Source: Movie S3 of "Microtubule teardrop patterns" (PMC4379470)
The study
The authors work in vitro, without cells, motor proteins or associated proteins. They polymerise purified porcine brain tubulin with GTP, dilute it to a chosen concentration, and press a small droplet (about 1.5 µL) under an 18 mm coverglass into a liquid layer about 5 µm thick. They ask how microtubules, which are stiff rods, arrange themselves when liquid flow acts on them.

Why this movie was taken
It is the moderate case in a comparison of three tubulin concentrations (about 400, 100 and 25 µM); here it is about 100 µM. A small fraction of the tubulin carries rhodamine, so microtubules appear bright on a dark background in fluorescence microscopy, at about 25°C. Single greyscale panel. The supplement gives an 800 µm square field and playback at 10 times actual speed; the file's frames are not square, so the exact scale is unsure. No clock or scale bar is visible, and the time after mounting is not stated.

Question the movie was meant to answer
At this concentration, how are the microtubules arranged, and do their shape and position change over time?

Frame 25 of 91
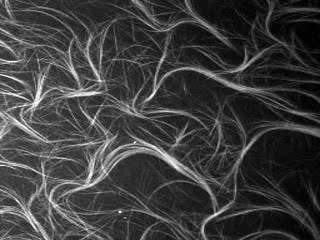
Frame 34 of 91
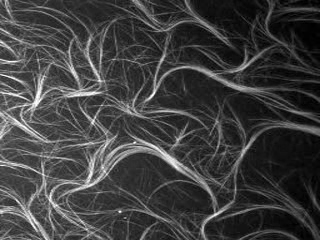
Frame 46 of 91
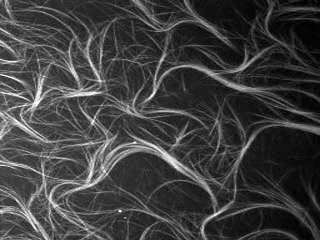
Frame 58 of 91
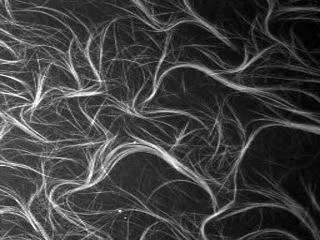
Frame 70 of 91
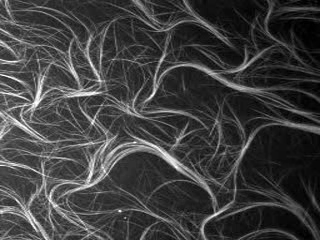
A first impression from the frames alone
Outer strands peel off at the bend while the same bundle becomes compact further along. The frames show a fine strand with an apparently free end and then a second arched strand separating from the shoulder with a dark gap, while strands beyond the shoulder draw into a narrower, brighter bundle. Inference: without crosslinkers the filaments slip when bent, so strands separate where curvature is high and collect where the bundle runs straight. The arched strand leads the thicker bundle, as expected if a distributed push bends a thin strand more easily than a thick one.

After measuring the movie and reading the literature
Already-loose strands drift off a bending bundle
At one bend, two thin microtubule strands that already lay apart from a thick bundle drift further away while the bundle gets narrower downstream, probably because a shared push moves the loose strands further than the held bundle.

No test here could show slip between filaments, strand depth or flow speed, so the cause stays inferred. What can be seen is one site: 1 of 4 multi-strand arches in this movie, and 0 of 2 other movies.

At the right-hand shoulder two fine strands arch over a thick microtubule bundle. They do not come off it during the stated frames: both are already separate, with dark gaps, in frame 1. The gaps then widen. At one column the middle gap grows from 9.1 to 16.5 pixels and the outer from 15.0 to 23.0. The top strand's apparent free end fades at a similar place throughout, so it may not be a tip.

Further along, the bundle narrows from 11 to 5 and from 9 to 5 pixels at two columns, with a brighter peak and summed intensity within about a tenth: gathering of existing material. At x=298 the trailing edge moves 8 pixels and the leading edge 4. Drift does not explain it.

I favour unequal transport of loosely held strands. Five tracked lines step partly together (correlations 0.56-0.89, helped by a late field-wide jump), and the thick bundle moves less and less toward its lower left, 4.7 to 1.0 pixels. The fine strands travel about 18 pixels where it travels 10.

Some measurements go against me. The bend tightens after frame 34, from a fitted radius of 36 to about 30 pixels, and most of the middle gap's opening follows. So bending may help, as the first reader proposed. Against bending as the trigger, separation came first, the top strand opens partly before the tightening, and the upper arch at 35-39 pixels keeps its strands. That arch never becomes as tight as the shoulder, so a threshold below its range is not excluded. The lower-right arch looked like a repeat but its measured width gave no consistent narrowing. Different depths could add to unequal speeds; projection alone cannot, since the gap increase, roughly 25 µm using the square still of this movie, far exceeds the 5 µm layer.

At about 400 µM the two bundles examined hold together or their gaps narrow. This agrees with the paper, where moderate bundles 'separated at the edge' and dense ones support each other, with fanned edges in Fig. 4B,E and S8E. The paper gives no time course for this movie. The nearest opened paper is therefore the source itself; what remains is a tracked example. The searches missed the classic bundle-mechanics papers. A focus series, tracer beads and speckle-labelled filaments would separate the explanations.

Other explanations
(1) Bending itself drives the strands off by slip between filaments (first reader), about 25%. FOR: circle-fit radius of the main bend is 36 px over f10-34, then 32 at f46 and 29-31 by f58-90, and most of the middle gap's growth follows (12.4 to 16.5 px at x=254, 6.5 to 10.0 at x=262). An earlier spline fit also showed tightening with straightening downstream (mean 0.016 to 0.006 per px), though its peak radii (51 to 26 px) differ from the circle fit and depend on smoothing. AGAINST: strands start separate; the top strand opens mainly in f20-58, partly while the fitted radius is still about 36 px; the upper arch at 35-39 px keeps its strands. The upper arch never reaches 29-31 px, so a threshold below its range is NOT excluded. Circle fits to the middle strand were unstable (7.7-34.6 px), so 'the thin strand bends more' is untested.
(2) Strands at different depths carried at different speeds, about 12%. The layer is about 5 µm and some microtubules are stuck to glass; nothing here measures depth. Projection alone fails: a gap increase of about 25 µm needs real in-plane motion.
(3) Drift, refocus, bleaching or codec, under 3%: keyframe jumps every 12 frames cannot make opposite trends in gap and width.
(4) New microtubule growth, under 3%: the same strands are followed throughout.

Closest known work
Nearest: PMC4379470 (source, opened): same sample, and it already states that moderate bundles separate at their edges. Left as new: only the tracked widening and the simultaneous downstream narrowing at one site.
PMC9730755 (opened at selected passages): curvature and shear analysis of bending microtubule bundles; differs in kinesin crosslinks and PEG; the passages read do not describe strands leaving in flow.
PMC13308056 (opened, one passage returned; abstract): cohesion of microtubules by liquid bridges; no flow bending in what was read.
Abstracts only: PMC5175155 (splitting of single microtubules by kinesin) and PMC11268426 (depletion-bundled motor bundles); PMC5454310 (fish-fin rays splay when bent, an analogy), a check.
That bundles without crosslinkers have weak shear coupling is established knowledge; the search did not return the classic bundle-mechanics papers.

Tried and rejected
Onset of peeling at frame 26: rejected. Drift: rejected. Repeat in the lower-right arch: looked likely by eye, not borne out by measured width. Curvature threshold: no sign at or above the upper arch's 35-39 px, not excluded at 29-31 px. First tracker lost the top strand at x=250 and x=268; rerun with tighter settings, where x=266 still merges top and middle at the end, so that value is unused. Fork-position detector failed. Second-moment widths in a check at x=276 and from x=292 outward include neighbouring strands; edge widths from a check are used. Middle-strand and lower-right circle fits unstable; row 180 of the pinning test locked onto another strand. Bright particle moved about 1 px, probably stuck, so no flow speed. Searches for bend-induced splitting found no direct match.

